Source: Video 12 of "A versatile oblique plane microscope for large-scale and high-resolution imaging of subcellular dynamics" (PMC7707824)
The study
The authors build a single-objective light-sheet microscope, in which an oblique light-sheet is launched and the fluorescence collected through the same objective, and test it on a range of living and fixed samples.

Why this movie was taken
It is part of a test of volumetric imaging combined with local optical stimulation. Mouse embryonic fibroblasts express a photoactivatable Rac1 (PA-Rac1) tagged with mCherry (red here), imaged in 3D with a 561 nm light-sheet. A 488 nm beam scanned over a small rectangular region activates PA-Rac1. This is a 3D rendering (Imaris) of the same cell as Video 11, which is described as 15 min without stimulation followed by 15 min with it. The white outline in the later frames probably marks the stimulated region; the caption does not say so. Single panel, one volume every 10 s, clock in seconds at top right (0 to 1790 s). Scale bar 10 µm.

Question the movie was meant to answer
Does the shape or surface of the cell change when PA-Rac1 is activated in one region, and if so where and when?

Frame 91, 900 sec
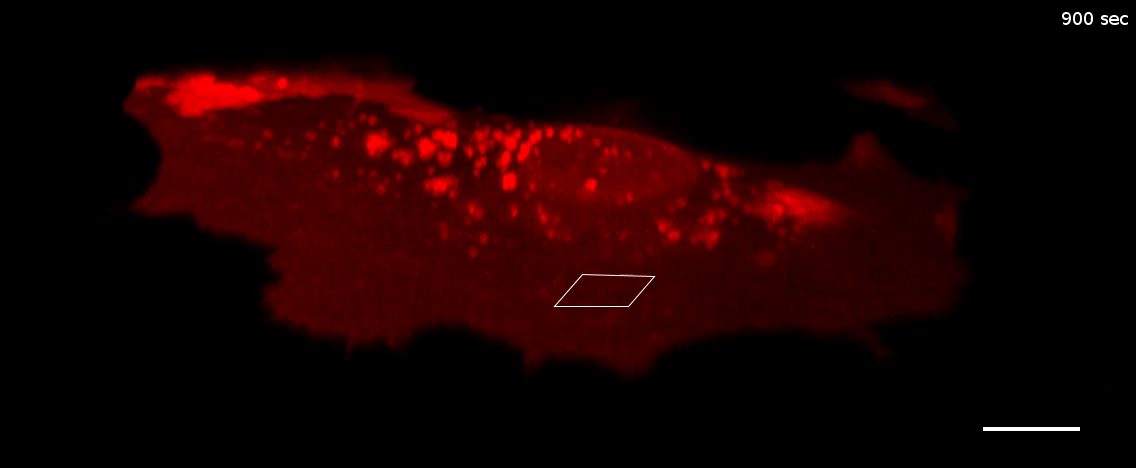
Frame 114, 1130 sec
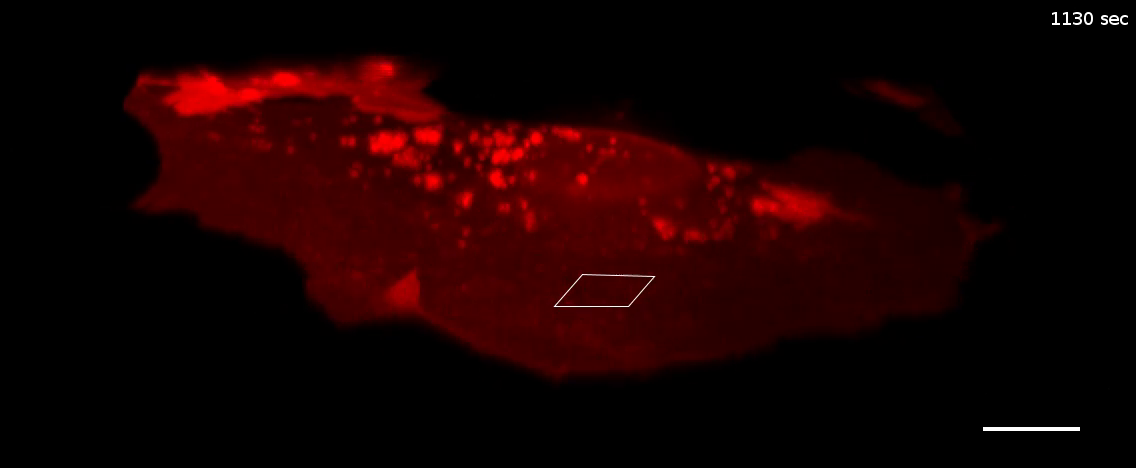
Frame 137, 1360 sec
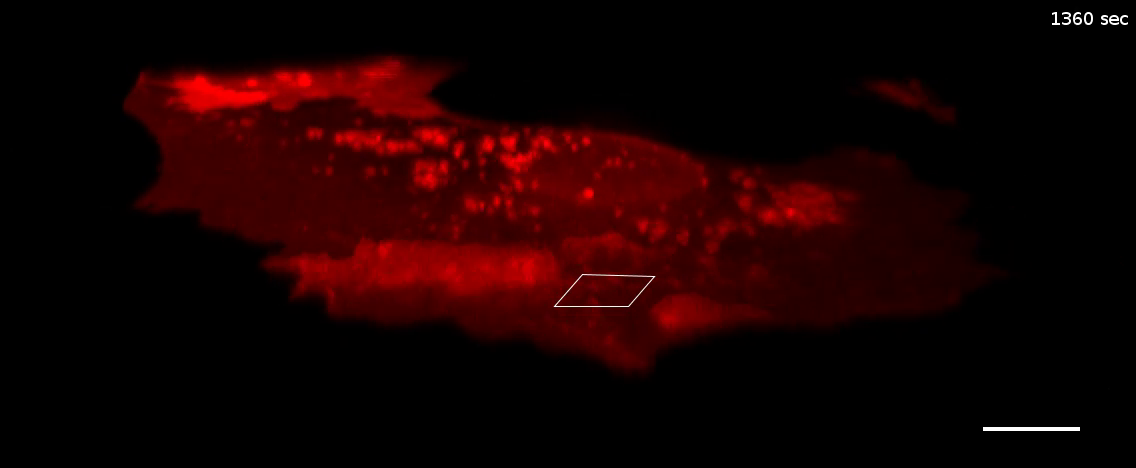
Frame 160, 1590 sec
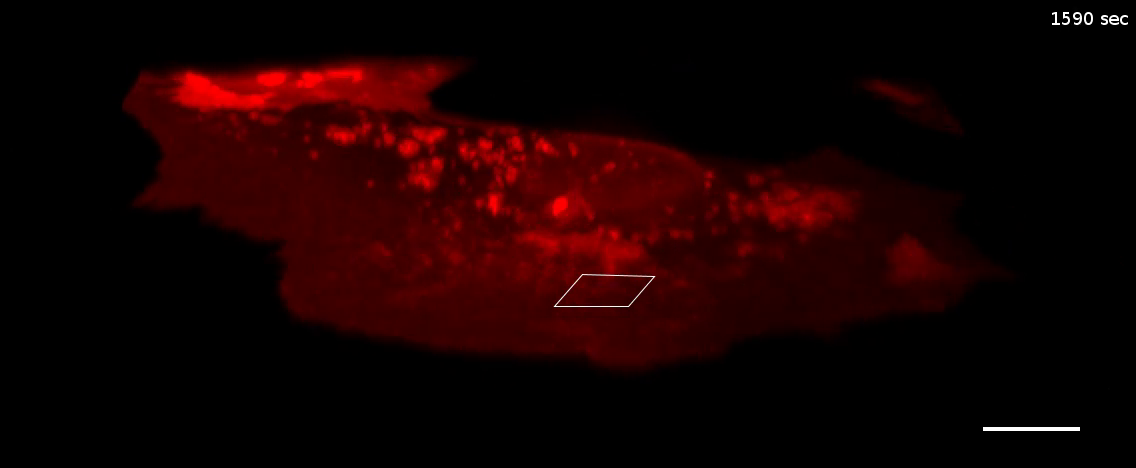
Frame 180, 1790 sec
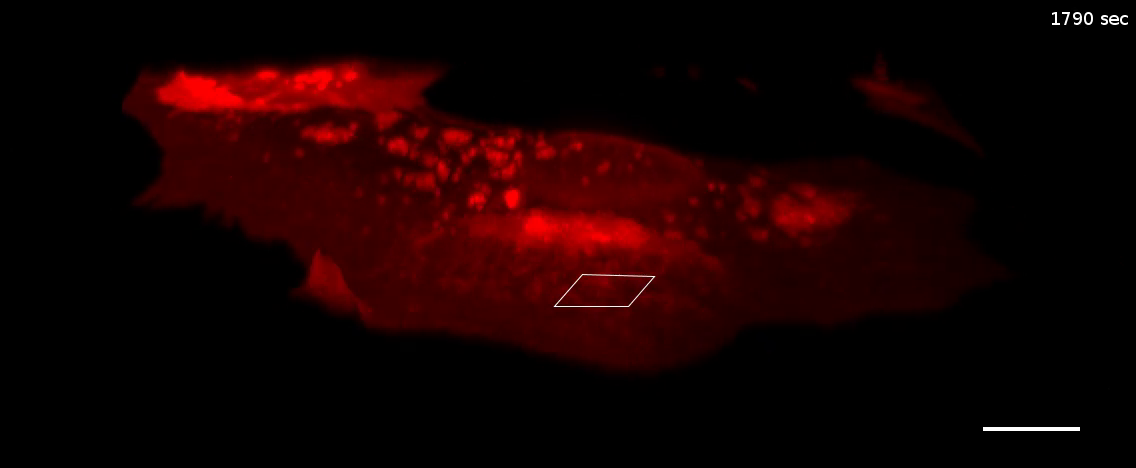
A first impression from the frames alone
Separate folds give way to whole-margin folding as one unit. Seen: baseline folds appear at scattered sites at different times, mostly 5-20 µm wide. After the outline appears, folding starts near the patch (1170 s), then shows as separate patches to the left, centre and right (1220 s), then as a left band plus a right fold (1360 s). At about 1480 and 1720 s nearly 40 and then 50 µm of margin folds together. Inference: neighbouring stretches of edge may have become coupled, as excitable Rac1-actin units could be once a raised Rac1 level brings them all near threshold, or membrane tension could synchronise them. A simple spread of active Rac1 from the patch predicts a graded response, strongest near the patch, and less obviously a synchronous one.

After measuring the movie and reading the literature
Light-activated cell edge folds in wider units
In the one fibroblast filmed, after Rac1 was switched on by light in a small area, the nearby edge stopped moving in small independent pieces and peeled up in four large folds, the first two spreading along the edge in about a minute and the last two lifting 30 to 40 µm almost at once.

This is one cell with four folding events, and no control cell can be examined. Cause and mechanism are therefore untested; the change in edge behaviour is seen.

Before stimulation the lower margin moves as many small units. Spikes and folds appear at scattered places, often slide sideways, and none exceeds about 12 µm in a frame. Velocities 10 µm apart are unrelated (correlation 0.06).

After the outline appears at 900 s the central stretch swells outward. Four episodes follow. The first begins at the left corner near 1100 s, about 20 µm from the patch, and runs through it to the right. The second starts at the patch and runs left. The third (about 1470 s) and fourth (about 1710 s) lift roughly 35 and 40 µm almost together. On a common 28-µm stretch the onset spread is 60, 50, 10 and 10 s. In cross-section the fold is an upright sheet that falls toward the nucleus.

Maximum fold width rises from 11.5 to 42.5 µm, and the correlation length of edge velocity from about 2 to 10 and then 24 µm. The rise survives removal of any one event, sign-only velocities and a time-shuffled null. Other edges of the same cell show no comparable rise at 10 µm.

Three measurements limit the claim. Between folds, coherence is weak (0.23 at 10 µm), so it belongs mainly to the folding episodes. Edge retraction times do not tighten steadily (SD 40, 21, 4, 18 s). The far end of the cell also became more active, though not coherent over 10 µm.

The best-supported reading, at about 55%, is that Rac1 makes a continuous lamellipodium that lifts off as a sheet. Event 3 spreads at roughly 1.3-2.6 µm/s, sampling-limited, against 0.10-0.21 µm/s for published dorsal-ruffle waves, which suits peeling; several start sites would look the same. An excitable network with a lowered threshold is a real rival, and activation outside the patch may contribute.

The paper reports large dorsal ruffles and faster, longer protrusions in seven cells, using 0.92 µm windows, but not coherence between windows. Figure 7C-D show the early, patchy stage. Lift-off of PA-Rac1 lamellipodia as long ruffles is published, as is extension followed by curling. What remains new is the measured gain in coherence on the facing edge and the move from travelling to near-simultaneous folds. The paper's N=7 and N=6 recordings could test it.

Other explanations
1. Excitable Rac1-actin network with lowered threshold (about 25%). For: two travelling then two simultaneous events; PMC6413885 reports faster, wider, then synchronous waves in Dictyostelium. Against: four events at uneven intervals, no periodic autocorrelation peak, no activity probe. Not exclusive of lift-off.
2. Spread or scatter of activation beyond the patch, giving similar Rac1 levels along that margin (about 12% alone; likely contributor). For: early protrusion extends beyond the patch. Against: does not by itself explain simultaneous retraction, and the first fold is at the far corner. The 488 nm path is a scanned beam; the dose outside the patch is unknown.
3. Spontaneous change of this cell coinciding with 900 s (about 7%). For: the later baseline folds (740, 880 s) were among the larger ones, the edge was smoothing before 900 s, and the far end also became more active. Against: correlation at 10 µm stays <=0.12 in all windows to 880 s and is 0.43 in the first stimulated window.
4. Display, bleaching or segmentation artefact (about 1%). V11 display level steps near 900 s, but fold brightness is locally normalised, V11 is hardly saturated, results hold at two edge and four fold thresholds, and other edges in the same frames lack the change.

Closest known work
Nearest: PMC8042924 (passages opened). PA-Rac1 light gives long, straight ruffles that assemble at peripheral lamellipodia, "lift off" and travel over the dorsal surface; length grows on repeated stimulation. Same tool and lift-off. Left as new: a before/after measure of lateral coherence along one margin, the comparison with other edges of the same cell, and travelling folds followed by near-simultaneous ones, in one cell.
PMC4029798 (passages opened): PA-Rac1 extends a flat lamellipodium whose edge then curls into ruffles; no lateral coherence.
PMC6413885 (passages opened): lowered threshold makes excitable waves faster, wider and then synchronous; Dictyostelium, chemical perturbation.
PMC4289068 (passages opened): recurrent dorsal ruffles in fibroblasts, lateral speed 0.12 µm/s, period about 6 min; travelling, not photoactivated.
PMC10724141 (passages opened): Rac activates Rho, linking protrusion to retraction.
PMC6240110 (passages opened): membrane spread of an optogenetic partner decays over about 5 µm (different tool).
Abstracts only: PMC4766498, PMC7380942, PMC10297213. Begemann 2019 (Nat Phys) known only as cited in PMC8042924.

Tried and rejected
Simple graded spread as sole cause: displacement is uneven and the first fold starts about 20 µm from the patch; spread itself is not excluded.
Regular clock: no clear periodic peak.
Monotonic tightening of synchrony over four events: held in the fold map, not in edge retraction times; claim narrowed to two travelling, two simultaneous.
Other edges "unchanged": withdrawn; the far end became more active, though not coherent at 10 µm.
One front at >=2 µm/s: softened to 1.3-2.6 µm/s, sampling-limited.
Spike noise, one dominant event, or large amplitudes as the reason: contrast survives smoothing, leave-one-event-out, sign-only and clipping at 2 µm/min.
Coherence throughout the stimulated phase: weak outside fold windows.
Bleaching or saturation: see rival 4.
Searches gave no direct match; closed papers on edge morphodynamics could not be checked. A check failed and was repeated as a check.

